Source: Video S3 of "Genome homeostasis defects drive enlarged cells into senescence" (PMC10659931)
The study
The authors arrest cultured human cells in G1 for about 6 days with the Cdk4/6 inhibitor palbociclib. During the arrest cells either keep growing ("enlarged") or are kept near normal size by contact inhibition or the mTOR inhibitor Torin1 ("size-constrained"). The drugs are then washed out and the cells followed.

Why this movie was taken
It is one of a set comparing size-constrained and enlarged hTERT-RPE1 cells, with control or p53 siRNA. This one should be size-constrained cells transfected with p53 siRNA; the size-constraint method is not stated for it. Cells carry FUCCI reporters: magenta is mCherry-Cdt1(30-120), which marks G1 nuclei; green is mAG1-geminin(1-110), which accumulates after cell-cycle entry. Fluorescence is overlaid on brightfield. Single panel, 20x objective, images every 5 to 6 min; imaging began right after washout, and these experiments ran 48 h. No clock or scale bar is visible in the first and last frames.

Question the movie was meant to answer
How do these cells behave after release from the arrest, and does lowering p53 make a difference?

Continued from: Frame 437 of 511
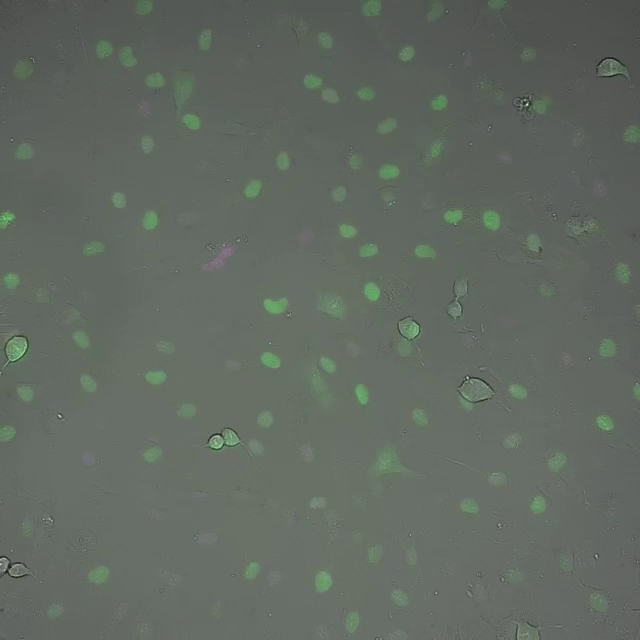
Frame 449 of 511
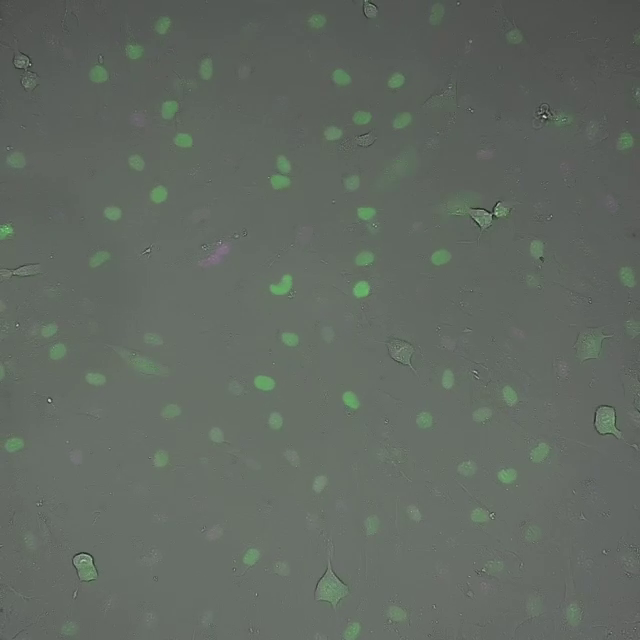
The second mitotic wave is still being fed from G2, about 37 to 45 hours after washout, with roughly a dozen more cleavages in this 60 to 72 minutes. The three cells still single at the left edge and right of centre all split within 10 to 12 minutes, so they show no sustained checkpoint arrest. The central and lower-central cells that had just released geminin become pairs within 20 to 24, then flatten and dim.

Newer entrants vary modestly. One upper-central cell goes from geminin release to paired bodies in about 30 to 36 minutes. The cell right of it takes nearer 50 to 60, mostly spent drawing in its broad edges. The lobed nucleus beside it keeps geminin throughout that division, then releases it, which again points to cell-autonomous timing.

Several others have just released geminin or are contracting. The notched central nucleus bends further into a crescent but retains geminin, so whether this is late-G2 deformation or an abnormality is unsettled. The granular cell remains Cdt1-only.

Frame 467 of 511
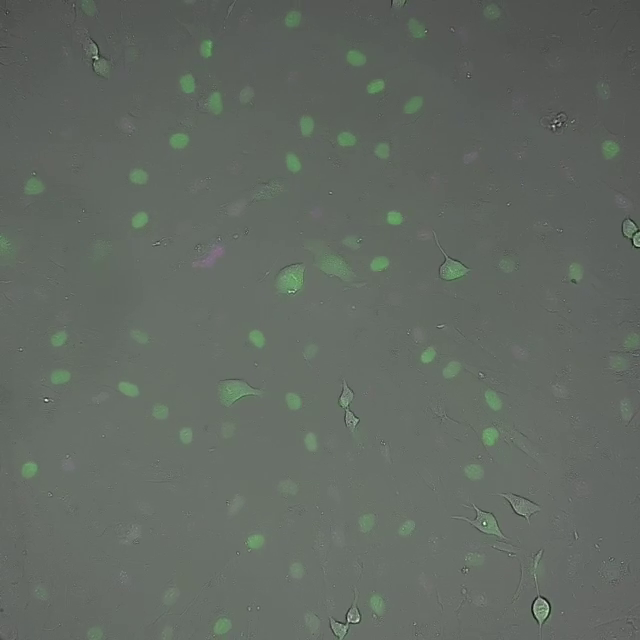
The second mitotic wave continues about 38 to 46.5 hours after washout, and it has reached the notched central nucleus. Its crescent kept geminin until shortly before the end, then geminin filled the cell, which is now contracting. Its shape did not block mitotic entry, though late-G2 deformation and structural abnormality both remain possible until it divides. The round-nucleus cell beside it follows about 15 minutes later.

Most cells contracting earlier in the lower half and at right split within 15 to 36 minutes. In the touching central pair, the lower cell goes from geminin release to paired daughters in about 30 to 36 minutes, and these flatten and dim within 18, consistent with APC/C activity. Its upper partner keeps nuclear geminin, so the switch remains cell-autonomous. An upper-left cell takes nearer 45 to 55 minutes.

Several right-side cells are still undivided. Somewhat fewer nuclei are strongly geminin-positive, so mitosis may be draining the G2 pool. The granular cell remains Cdt1-only.

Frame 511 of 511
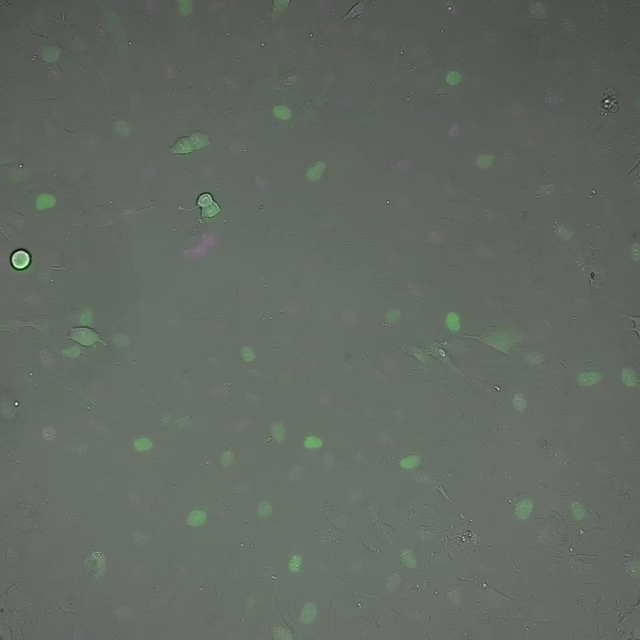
The second mitotic wave is draining, about 42.5 to 51 hours after washout. Clearly geminin-positive nuclei fall by roughly half, and many flat cells now carry only faint Cdt1, as expected when APC/C-Cdh1 resets daughters to G1. Mitosis remains quick in most cells: the left-central pair still had nuclear geminin 35 to 42 minutes ago, and the lagging lower-right cells divided within a similar time. The notched cell also divides early in the interval, into two similar bodies 40 to 65 minutes after geminin release, so its nuclear shape did not prevent cleavage; equal chromosome segregation is not shown. A few others have just released geminin.

One left-edge cell is the exception. It released geminin as the interval began, then stays round and geminin-filled for over three hours, a strong candidate for prolonged mitotic arrest, perhaps with the spindle checkpoint restraining APC/C. Detachment or death is also possible.

The granular cell that once left mitosis undivided remains Cdt1-only. Overall, most cells re-entered and divided, many apparently twice, as expected if size constraint preserves proliferation; isolating p53's contribution requires the control.

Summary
Palbociclib washout lets these RPE1 cells restart the Cdk4/6-Rb-E2F pathway. Degradation then reports each step: geminin accumulates once APC/C-Cdh1 is shut off, the Cdt1 fragment is cleared as S phase proceeds, and APC/C destroys geminin at mitotic exit. Nearly all visible nuclei begin with Cdt1 alone. Geminin first appears about 3 hours after washout, mixed nuclei are common by 5.5 to 6.5 hours, and most cells have entered by 11 to 13. Entry is staggered, and some cells lag for many hours.

The first mitoses come at 13 to 16 hours and peak near 18 to 21.5, mostly taking under an hour from geminin release to paired daughters. By 23 to 28 hours most cells are flat, with faint Cdt1, in a new G1. The first daughter regains geminin by then, and dozens follow by 28.5 to 34.5 hours. A second wave of mitosis is strongest around 35 to 45 hours and drains by 42.5 to 51.

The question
These cells re-enter after release (frames 67 to 131), divide (159 to 217), return to G1 (281), then enter and complete a second cycle (345 to 511). One daughter of the first dividers can be followed to its own division 17 to 21 hours later. Both conspicuous laggards, above centre and at far left, eventually entered, and the first of them divided. Lasting withdrawal is rare: the convincing case is a cell that failed to divide, though at least one ordinary-looking nucleus stays Cdt1-only for 6.5 hours or more late on (frames 394 to 472).

For p53, this movie alone cannot answer, but the companion movies help, with their conditions inferred from file order and nuclear size. In the presumed size-constrained control, geminin-positive nuclei reach half the starting cell number slightly sooner (frame 109 against 117 here), so p53 siRNA does not hasten first entry. In the presumed enlarged cells it does: with control siRNA that level comes near frame 157 and many nuclei never lose Cdt1, while with p53 siRNA it comes near 109. The second geminin wave is larger relative to the first here (about 1.8-fold) than in the size-constrained control (about equal), so p53 loss may help daughters continue. That is tentative: one field each, different densities, and knockdown not verified here.

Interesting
1. The granular Cdt1-only cell left of centre is the large central cell of the first wave, among the largest nuclei at the start. It held geminin throughout for 90 to 110 minutes, flattened without a furrow (frames 173 to 193), then rebuilt Cdt1 in a two-lobed nucleus and stayed in G1 to the end, some 27 to 32 hours. Mitotic slippage or failed cytokinesis followed by tetraploid G1 arrest is likely. In other work, delayed mitosis triggers p53-dependent G1 arrest [PMC11821534], so this cell may have escaped knockdown or met a p53-independent block. Histone imaging, then staining p53, p21 and phospho-Rb in this lineage, would tell.

2. Several second-cycle nuclei become lobed, blebbed or crescent-shaped while geminin-positive, yet every one I could follow cleaves in two: the two-lobed daughter (by 365), the large central one (413), a central lobed one (427) and the notched one (471). The two-lobed nucleus was oval for hours after its parent divided, so failed cytokinesis is unlikely there. Deformation or missegregation remain possible. Lamin and histone imaging with chromosome counts would separate them.

3. Two other mitoses are slow. A lower-left cell with two touching nuclei takes 2 to 2.5 hours and may not complete cytokinesis (frames 246 to 274). A left-edge cell is still round over 3 hours after rounding (frame 511). Checkpoint delay is plausible, with extra chromosomes a possible cause in the first; the second may be dying. An Mps1 inhibitor with chromosome and death markers would tell.

